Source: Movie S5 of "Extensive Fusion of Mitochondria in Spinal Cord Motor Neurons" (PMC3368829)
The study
The authors put mitoKaede, a fluorescent protein targeted to the mitochondrial matrix, into cultured embryonic rat spinal cord neurons with a lentivirus. Blue light converts it from green to red, so mitochondria in one chosen area can be marked and followed.

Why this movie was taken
It is the second of three time lapses (Movies S4 to S6) of the same length of living neurite, here 5 h after part of it was photoconverted. The culture is apparently the 56-day one of the matching kymograph figure, with no drug mentioned. The authors could not tell axon from dendrite in living cells. Left panel: red channel (converted protein). Middle: green channel (unconverted protein). Right: merge; yellow or orange means both signals overlap. Scale bar 10 µm. The clock restarts at zero and runs to 01:29:30 over 180 frames (30 s per frame if read as h:min:s), but the text says one image every 10 s for 30 min, so the true timing is unsure. The direction of the cell body is not labelled.

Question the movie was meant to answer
5 h after marking, how are red and green protein distributed along the neurite, and what do individual mitochondria do during the filming?

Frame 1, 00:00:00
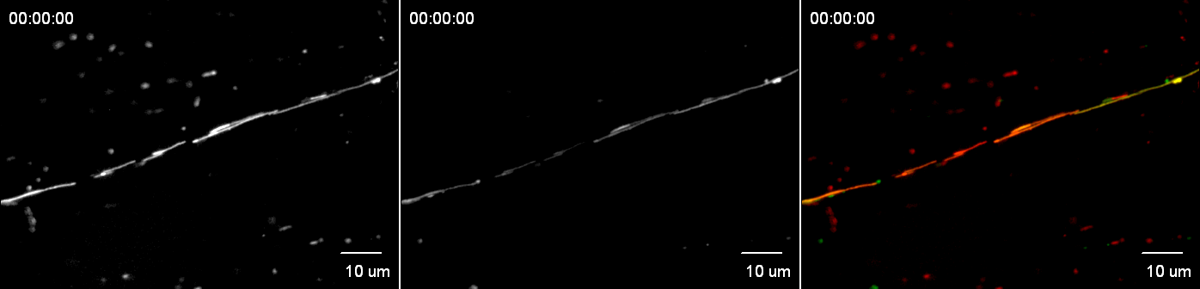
The neurite holds its mitochondria in a thin process, where microtubule motors (kinesin outward, dynein toward the soma) can carry them and docking can hold them still. In neurons generally, they also fuse and divide, and fusion mixes their matrix proteins. MitoKaede reports this exchange: photoconversion is irreversible, so converted protein marks matrix present in the lit region 5 h ago, while unconverted protein comes from unlit mitochondria, incomplete conversion or new synthesis and import.

At this moment the mitochondria form long threads, in places side by side, separated by short gaps without signal. A thick thread and its continuation run for about 50 µm without a gap, so this stretch is probably many organelles packed end to end and side by side. Converted protein runs along the whole visible neurite and dominates its middle, while unconverted protein is faint there and stronger toward both ends, especially in a bright mitochondrion near one end that carries both forms. A small spot beside the larger gap is almost purely unconverted, so mixing is incomplete. The graded overlap fits transport plus fusion, but one frame cannot separate that from partial conversion or new import, and closely packed organelles could overlap optically. The scattered spots off the neurite, mostly in the converted channel alone, may be autofluorescent debris or mitochondria in other processes. Filming will test which mitochondria move, meet or divide.

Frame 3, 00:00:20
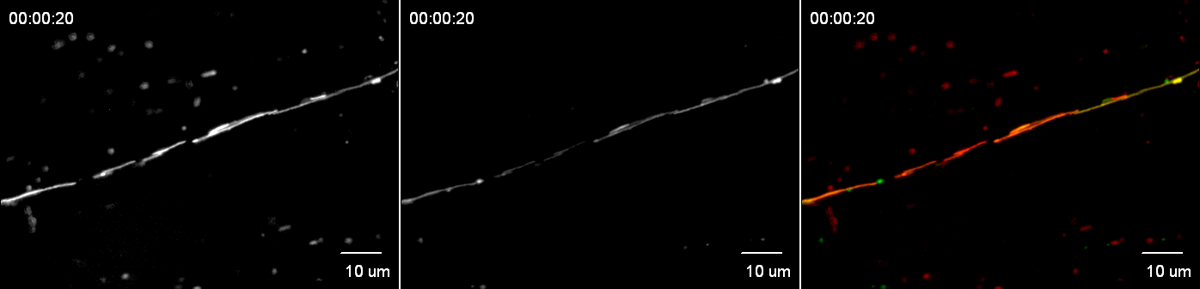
A small, mostly unconverted mitochondrion is probably being hauled along the neurite toward its converted middle. It appears beside the long thread at one end of the neurite, is about 5 µm further along in the next image, and is then gone as the small unconverted spot at the gap becomes larger and brighter. The simplest reading is that it ran another 6–7 µm and stopped at or beside that spot. The clock advances about 10 s per image here, which would make this roughly 0.5–0.7 µm/s, typical of microtubule motors in other neurons, but the jumps are large enough that its identity is inferred. With the soma unmarked, kinesin and dynein cannot be told apart.

The traveller gains no obvious converted signal as it passes the thread, so passing close need not mix matrix. Its arrival could be docking or fusion, or a focus change could explain the brightening. A second small unconverted body seems to creep about 1 µm the same way. The long threads and the bright mixed mitochondrion stay put.

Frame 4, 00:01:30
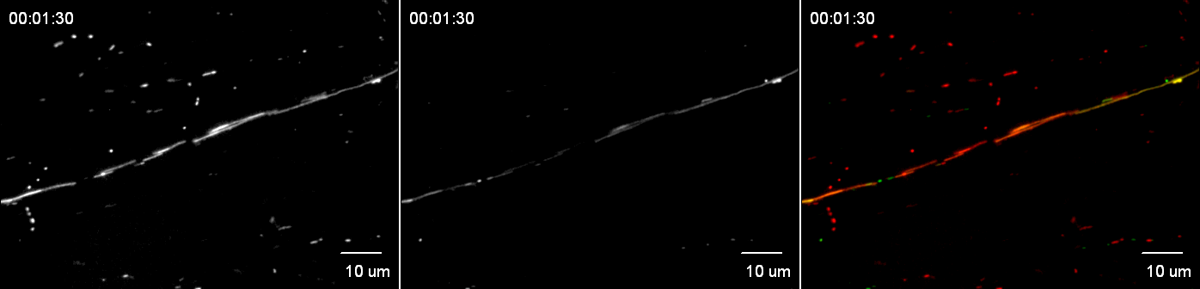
Most mitochondria in this neurite are holding position, consistent with anchoring: over about 70 s by the clock, the long threads and the bright mixed mitochondrion keep their places. The focal plane has shifted, so the sharper outlines and dimmer threads are not evidence of fission or protein loss. In the converted middle, a small, largely unconverted mitochondrion lies end to end with a converted one, about 2 µm apart centre to centre, and both keep their own matrix. Contact, if they touch, has not produced visible mixing.

At the larger gap, the enlarged unconverted spot now looks like two small bodies roughly 2–3 µm apart. That weakens the idea that the traveller fused there; it probably stopped nearby or moved on slightly, though blur may have merged them earlier. A third unconverted body is now about 3 µm behind them on the long thread, probably the slow creeper advanced by some 5 µm, so small mitochondria are following one another inward.

Many off-neurite spots sharpen into short rods, some in rows with converted and unconverted members, making mitochondria in thin neighbouring processes likelier than debris.

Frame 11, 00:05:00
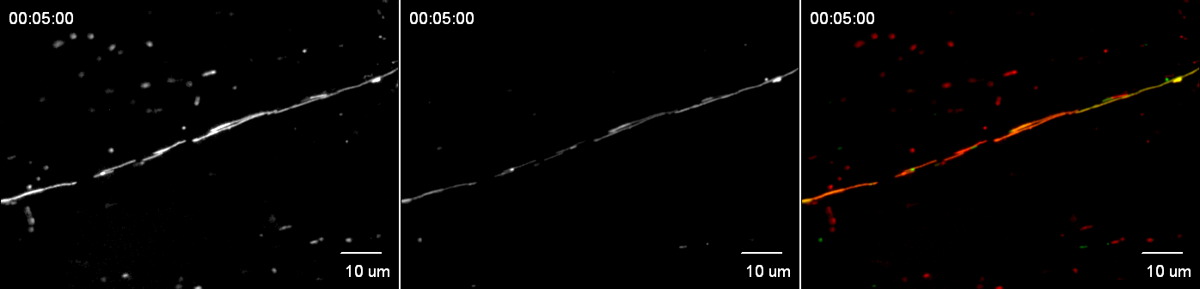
Small, mostly unconverted mitochondria are being carried into the converted stretch in runs and pauses, while the long threads and bright mixed mitochondrion stay anchored. Of the two bodies at the larger gap, the leading one sets off between about 2:00 and 2:30. The rear one stays paused until 4:00, then covers roughly 4 µm between images and ends beside the first converted threads. Two bodies are visible ahead of it by 2:30. By 4:00, one is farther along the converted stretch, where it then slows to about 2 µm per image, and one is beside the next long thread, no longer distinct by 5:00. Who is who during passing is uncertain.

All net movement is in one direction, suggesting one dominant motor type, with pauses perhaps from docking or crowding. Bodies resolved beyond the first threads apparently slid past rather than fused; the rear body's double-labelled overlap and the lost body remain ambiguous. Images are now about 30 s apart by the clock, so these runs, mostly 0.1–0.3 µm/s, are slower than the first one seemed, unless the clock's first short intervals are unreliable.

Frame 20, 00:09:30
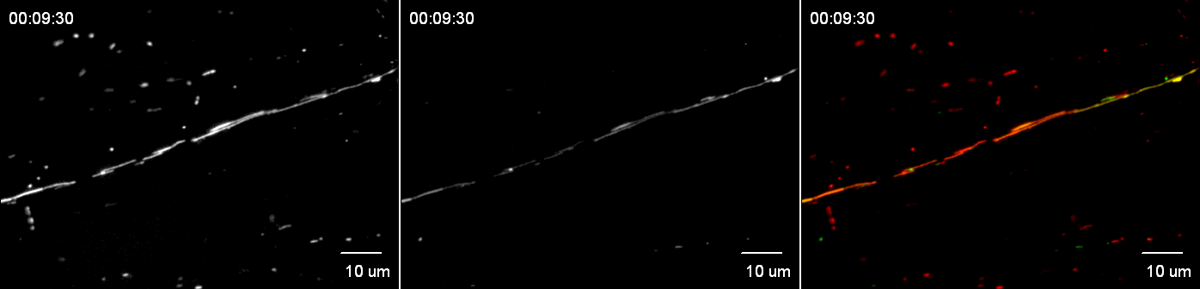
Mitochondrial traffic here is bidirectional. Two small unconverted mitochondria are carried along the thick converted thread, and one of them stops at its far tip from about 7:00 to 8:20, then runs on some 11 µm toward the bright mixed mitochondrion by 9:30 (about 0.17 µm/s by the clock). It leaves the thread no brighter behind it, so the pause was not a fusion.

Another unconverted body goes the other way. A dim body slips back along the thick thread from about 6:00, and by 8:00 one lies at the far end of the second converted thread, creeping 2–3 µm toward the larger gap by 9:30. This is probably one arrival from the opposite side, although a reversing traveller would look similar. Motors of both polarities therefore probably operate in this neurite. The creeping body's pace, about 0.03 µm/s, suggests crowding, repeated pauses or contention between motors.

The body beside the first converted threads has meanwhile not moved and keeps its unconverted matrix. It is therefore probably docked, and minutes of close contact have produced no visible mixing. The long threads stay anchored, and the blur at 9:00 is focus.

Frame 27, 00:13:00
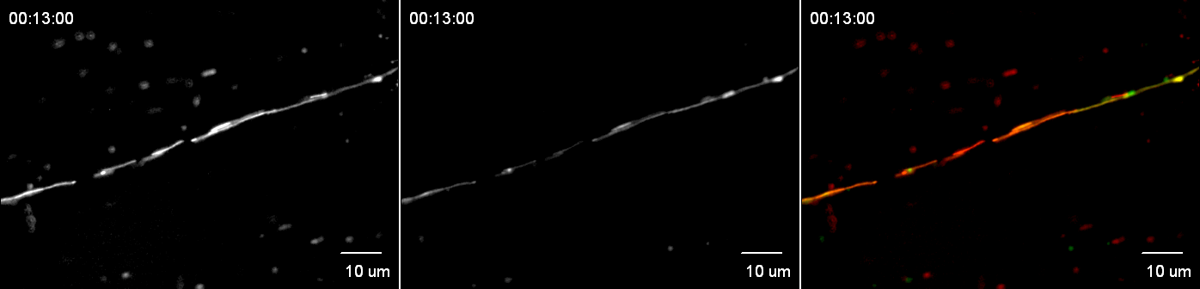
Two small mitochondria travel in opposite directions through the same stretch of neurite, the clearest evidence here that both motor polarities are at work. The one with faint unconverted matrix that had paused at the thick thread's tip is still running outward, 4–7 µm per image or about 0.2 µm/s by the clock, and reaches the bright mixed mitochondrion by 11:00. It is then lost, so it may have left the field, docked or fused.

At 11:00 a brighter, mostly unconverted mitochondrion is just beyond the mixed one, coming from the neurite end. It passes by 11:30 and has travelled roughly 15 µm toward the converted middle by 13:00, at uneven speed. It still looks unconverted after passing, so contact again produced no visible matrix exchange.

On the other side, the unconverted creeper on the second converted thread speeds up and crosses the first threads and the larger gap between 10:00 and 11:30, 6–8 µm per image, reaching the far long thread. It runs directly past the docked body, which stays where it is.

Such arrivals could supply unlabelled matrix to the marked region, if fusion follows. The mixed mitochondrion, its small neighbour and the long threads stay anchored. Defocus explains the swelling at 13:00.

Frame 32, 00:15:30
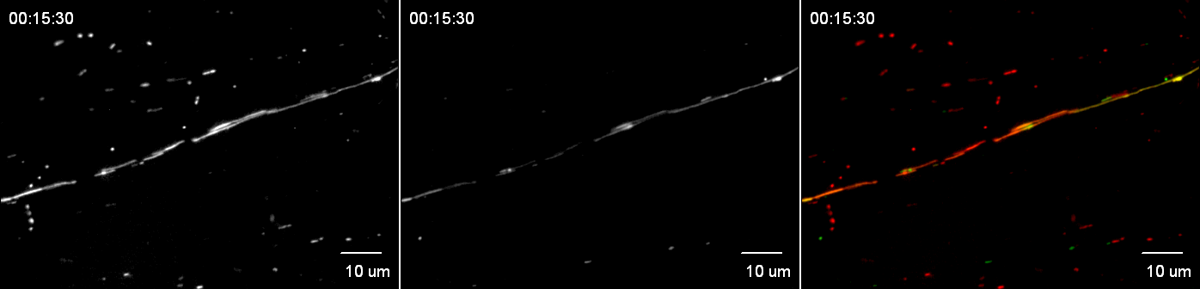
A small, mostly unconverted mitochondrion is being hauled from the neurite end into the converted middle, where it slows. This is the one that passed the bright mixed mitochondrion. It covers about 20 µm between 13:00 and 14:30 at 0.2–0.3 µm/s by the clock, then only about 2 µm by 14:50, once alongside the thick converted thread. Crowding or the onset of docking could brake it.

On the way it overlaps a mainly converted mitochondrion lying beside the thread, then emerges still unconverted and leaves that one in place. The overlap was a pass, with no visible matrix mixing.

By 15:30 no separate traveller is resolved. Unconverted signal is stronger at the thread's thick part, a few micrometres ahead, so it probably moved there. The resulting double-labelled overlap could mean fusion, but side-by-side packing would look the same, and only spreading of unconverted protein along the thread would favour fusion.

From the opposite end, a fainter unconverted mitochondrion leaves the far long thread at about 14:30, crosses the larger gap and reaches the docked body beside the first converted threads by 15:30. The long threads stay anchored; the sharper detail at 15:30 is focus.

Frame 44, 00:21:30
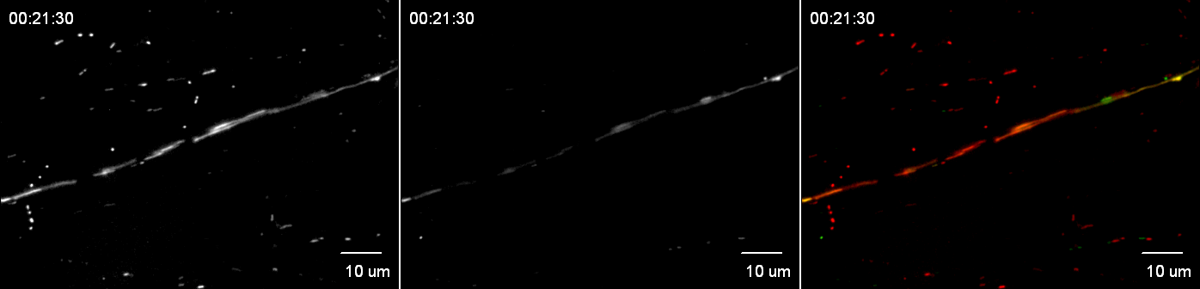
A docked mitochondrion fuses with a converted thread, the first matrix mixing visible here. The unconverted body that had sat beside the first converted threads since about 5:00 is still compact at 17:30. By 18:00 its signal has dropped by about a third, and unconverted signal along the adjoining 5–6 µm of thread, right up to its tip, has risen by about half. The change holds while the thread's converted signal and neighbouring threads' unconverted signal stay the same, and the total in this group of threads hardly changes. Protein spreading through a newly shared matrix explains this best. A body leaving would take its protein away, and one stretched alongside would have to match the thread exactly. Twelve minutes or more of docking preceded it, whereas passers-by did not mix.

Transport continues around it. The traveller at the thick thread's thick part, or one like it, reverses, creeps 1–2 µm by 16:30, then runs 4–6 µm per minute by the clock toward the bright mixed mitochondrion, stopping beside the mainly converted one. The thick part keeps no extra unconverted signal, so that overlap was packing.

A fainter unconverted mitochondrion passes the first threads and reaches the thick thread's tip by 20:30. A thin, converted one crosses the larger gap the same way at 16:30–17:00, so marked mitochondria also travel. Dimming at 21:30 is defocus.

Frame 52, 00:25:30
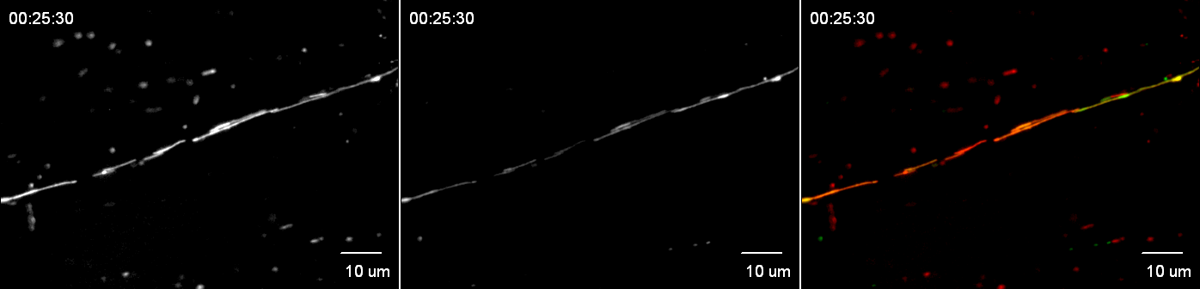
After a pause of about two minutes by the clock, the unconverted mitochondrion beside the mainly converted one slides on 2–3 µm toward the neurite end by 24:00, then another 1–2 µm by 25:30. The dimmer unconverted body it uncovers at the stopping place is a resident that has lain there since filming began, so the appearance of two bodies is not a division. The traveller had been overlapping it, and the two separate with the resident about as bright as before, so several minutes of contact left no visible mixing. The converted mitochondrion next to them also keeps its own matrix.

A second unconverted traveller appears just beyond the thick thread's tip at 25:00 and barely moves, so its direction is unclear. As the neurite comes into focus, the thick thread resolves into parallel strands, supporting side-by-side packing.

In the second converted thread, a bright double-labelled strand slides about 3 µm toward the larger gap between 23:00 and 26:00 and overlaps its neighbour. This marked mitochondrion is therefore not rigidly anchored, although the other long threads and the bright mixed mitochondrion hold position. The off-neurite mitochondria blur as the neurite sharpens, so they lie at another depth.

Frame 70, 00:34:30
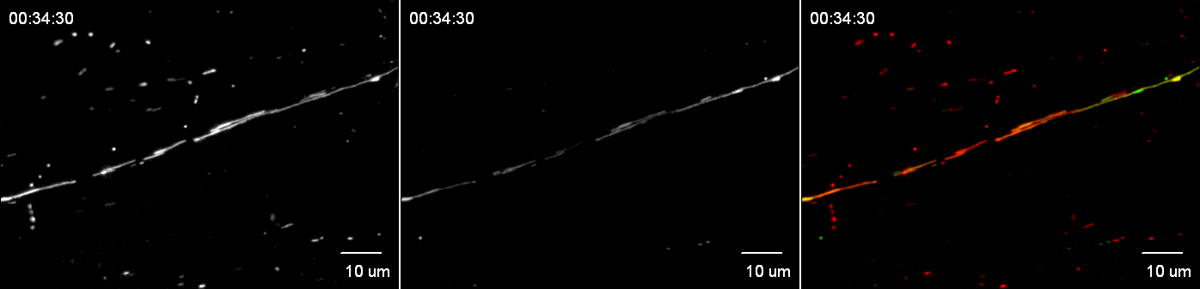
The brighter unconverted mitochondrion near the mainly converted one shuttles back and forth, then leaves toward the bright mixed mitochondrion. It edges about 1 µm outward by 27:00, slips back roughly 3 µm by 29:50, and lingers until at least 32:50. By 34:30, it is about 6 µm farther out, a net pace of about 0.06 µm/s by the clock. Such reversals probably reflect opposing motors taking turns on one organelle, with crowding or docking prolonging the pause. The track is continuous from image to image, although a second unconverted body comes up from the thick thread's tip by 28:00, and the two could have traded places.

The traveller stays compact and its converted neighbour keeps its own matrix, which favours side-by-side packing over lasting fusion, although brief or partial exchange could escape detection.

At the other end, a new unconverted mitochondrion runs along the far long thread between 31:00 and 32:00 and across the larger gap by 32:30, 6–8 µm per image (about 0.2 µm/s). It stops at the near tip of the first converted threads, creeps only about 1 µm by 34:30 and keeps its own matrix, so it is probably docking. The long threads, bright mixed mitochondrion and its small neighbour remain anchored.

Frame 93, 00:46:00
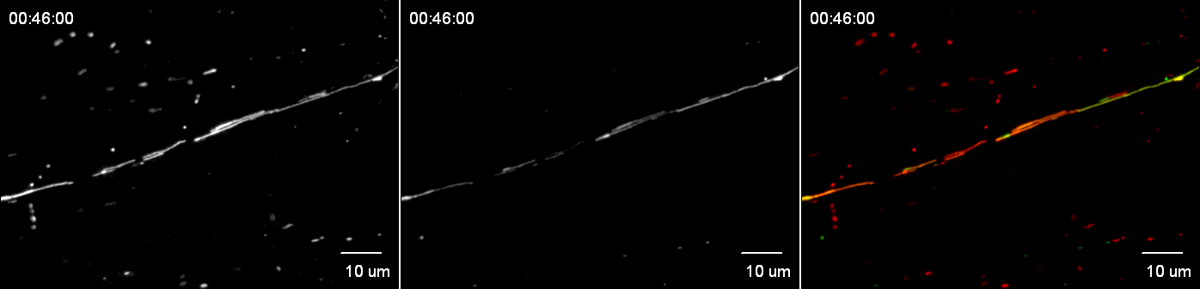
An unconverted mitochondrion is carried about 35 µm into the converted middle, reversing briefly on the way. The compact body between the bright mixed mitochondrion and the mainly converted one turns inward after 34:30 and passes the mainly converted mitochondrion. It backs up about 4 µm between 38:50 and 40:30, and has crept inward again by 42:00. It then covers roughly 11 µm in each of the next two 2-min steps, about 0.1 µm/s by the clock but unevenly, ending at the thick thread's far tip, facing the second converted thread. Its position is continuous from image to image, so this is very probably one organelle and the outward departure at 34:30 was only an excursion.

Opposing motors probably contended before one prevailed. The body leaves no lasting unconverted trail along the thick thread, so it apparently slid past rather than fusing; its overlap at the tip remains ambiguous.

The newcomer at the first converted threads slides about 3 µm farther by 37:00 and settles beside their bright spot. It stays compact and the rest of that thread gains no unconverted signal, unlike at 18:00, so it is docked without visible mixing. The far long thread has begun to slide outward, its gap-side tip moving about 1 µm; the other long threads stay anchored.

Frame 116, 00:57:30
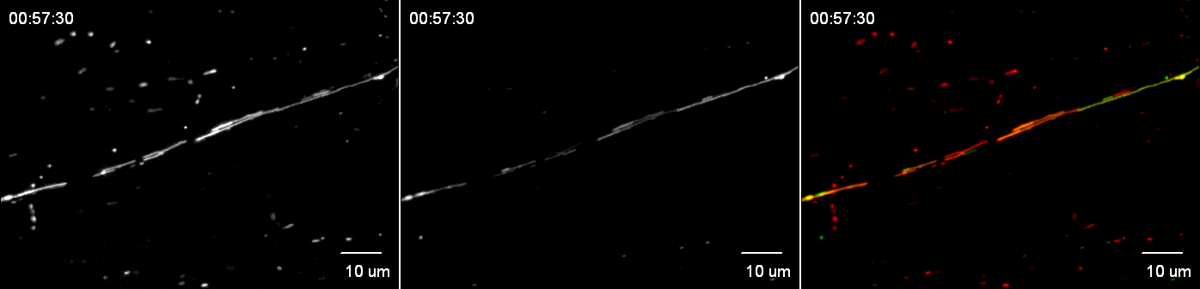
One small unconverted mitochondrion is hauled across the rest of the converted region and out to the far long thread, carrying its matrix past several marked organelles. It first seems to back up: at 48:00 the unconverted body is about 6–7 µm back, on the thick part of the thread, and by 49:50 it is at the tip again (two bodies trading places is possible). It then runs about 20 µm onto the first converted threads by 52:00 and some 19 µm across the larger gap by 53:30, roughly 0.15–0.2 µm/s by the clock. Along the far long thread it covers about 5 µm, pauses for two minutes, then creeps toward the bright double-labelled end.

A second, fainter and more elongated unconverted mitochondrion follows from the bright mixed end. It leaves there at about 52:00, pauses at the thick thread's end around 55:00, and is on the second converted thread by 57:30, about 50 µm in all at 0.15 µm/s.

The threads they passed regain their earlier unconverted signal, so both slid by without detectable mixing. At 56:00 a thin rod with converted but no detectable unconverted matrix lies in the larger gap, so a few marked mitochondria also leave their threads. The far long thread slides outward another 1–2 µm; the others stay anchored.

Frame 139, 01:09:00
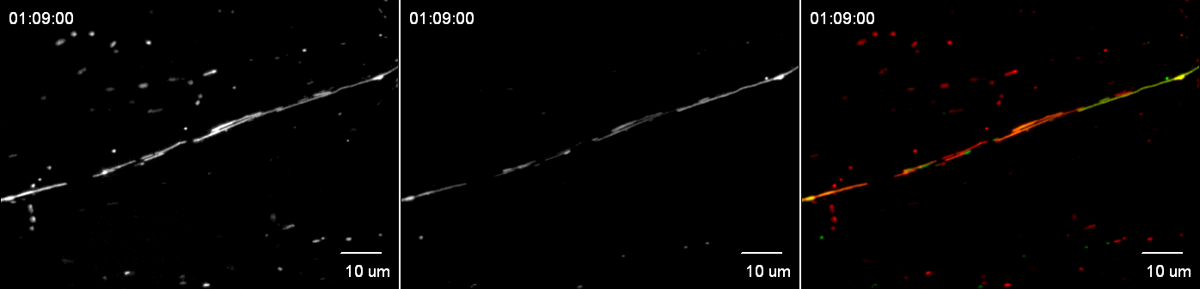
Opposing mitochondrial traffic meets and passes on the second converted thread. The elongated, mostly unconverted mitochondrion leaves that thread after 57:30, bridges toward the first converted threads by 59:30 and is in the larger gap by 1:01:30, roughly 0.1 µm/s by the clock. By 1:02:50 it is on the far long thread. The earlier traveller has meanwhile merged into the bright double-labelled end; docking, exit or fusion could explain its loss.

Two unconverted bodies then head back inward. A slow one creeps from the far long thread at 1:05:00 into the gap by 1:07:00, perhaps the elongated one reversed. A faster one overtakes it, crosses the first threads at about 0.2 µm/s and is at the junction by 1:07:00. A third comes from the opposite side, moving along the thick thread from about 1:03:00 and onto the second thread by 1:06:30.

The fast one and the oncoming one overlap at about 1:07:30–1:08:00. By 1:08:30 two bodies are separate again, one pausing and one running on toward the thick thread. They therefore passed or turned without fusing, though which is which is uncertain. By 1:09:00 the slow body has reached the first threads. The anchored threads keep their own matrix signals.

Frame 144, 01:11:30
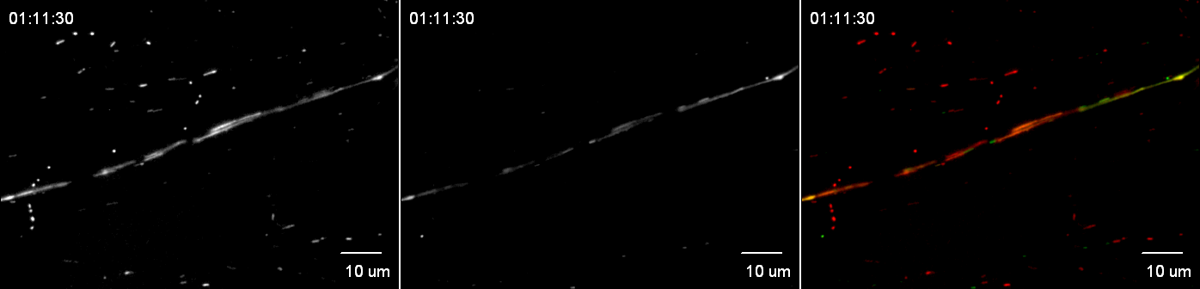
Small, mostly unconverted mitochondria are carried inward in a train. One already on the thick thread runs about 12 µm along it by 1:11:00. Behind it, a second advances about 3 µm and then 2 µm between images (about 0.1 µm/s by the clock) along the second converted thread. From 1:10:00 it creeps only about 0.5 µm per image, ending in the narrow gap before the thick thread. The third leaves the first threads, crosses the junction at 1:09:30 and covers nearly 6 µm, about 0.2 µm/s, onto the second thread by 1:10:00.

The second body's braking just where the thick thread's packed strands begin suggests crowding or docking, though opposing motors could also hold it. The first threads return to weaker unconverted signal behind the third, so it left no lasting matrix there. From 1:10:30 the third is drawn out along the second thread and almost still, yet remains distinct despite growing defocus, so it is stalled alongside rather than mixed in. The long threads and bright mixed mitochondrion remain anchored.

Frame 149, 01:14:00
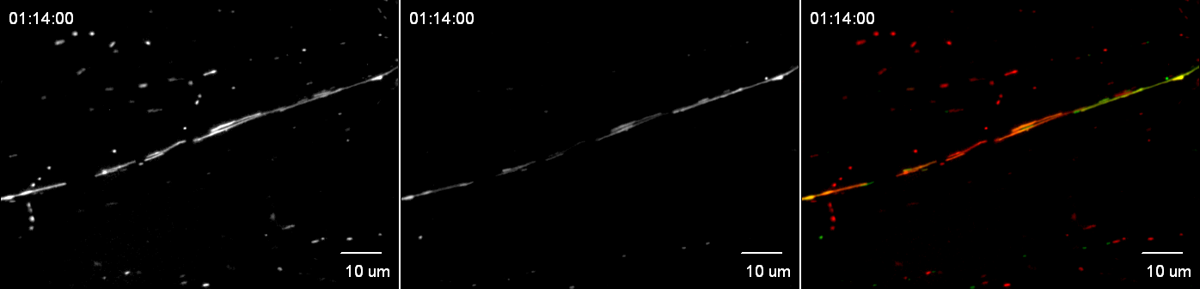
The unconverted mitochondrion stalled before the thick thread breaks out of its pause and is hauled along the whole of it. This makes the earlier braking a temporary hold, from crowding or opposing motors, rather than stable docking. It reaches the packed strands by 1:12:30, covering about 6 µm in one step (0.2 µm/s by the clock), then slows to roughly 0.07 µm/s by 1:13:30. By 1:14:00 it has probably crossed to the next thread's near tip, where unconverted signal strengthens. It stays compact and leaves no lasting bright spot behind, so this looks like another pass without visible fusion.

The follower moves off the second thread at 1:12:00 and enters the thick thread by 1:12:50, leaving the second thread's own signal as before. By 1:14:00 it merges with the thick strands, where docking, packing and fusion cannot be separated.

Marked mitochondria move too. A thin converted rod creeps inward across the larger gap from 1:12:00 to 1:12:50 and is then lost, probably among the first threads. A small body beside the junction, in place since the start, sets off outward beneath the first threads, about 3 µm by 1:14:00.

Unconverted matrix also appears at the far long thread's gap-side tip, perhaps another traveller. The long threads and bright mixed mitochondrion stay anchored.

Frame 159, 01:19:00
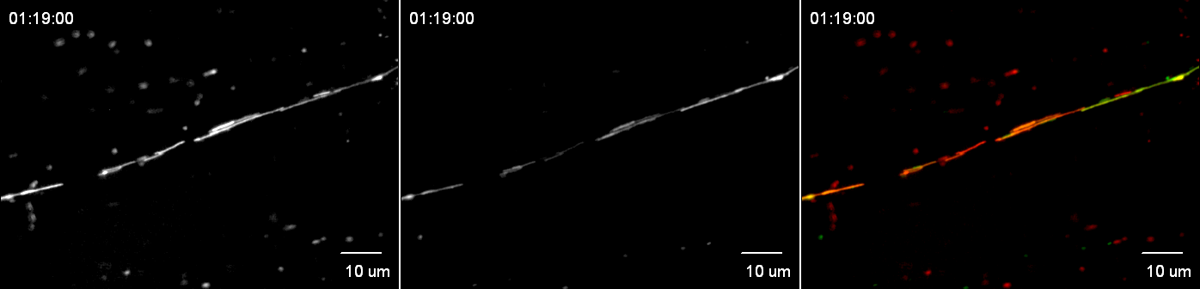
The unconverted mitochondrion at the far long thread's tip is hauled inward across the larger gap and three sets of marked mitochondria. It lingers in the gap between 1:14:20 and 1:15:30, reaches the first threads by 1:16:30 and is at the junction by 1:17:30. It then speeds from about 0.1 to 0.2 µm/s by the clock, entering the thick thread at 1:19:00. The small double-labelled body beneath the first threads meanwhile creeps about 5 µm the other way, toward the gap, and the two pass each other. Both polarities of motor are still engaged.

Ahead, the body that had crossed the thick thread runs on to the bright mixed mitochondrion by 1:16:00 and is lost there. The one still among the thick strands moves about 5 µm in 5 min and stays compact. This favours slow passage, perhaps through crowding, over docking or fusion.

A short converted strand of the second thread also slides about 2 µm onto the junction with the first threads, so another marked mitochondrion has come loose. The neighbouring strand and the other long threads hold position.

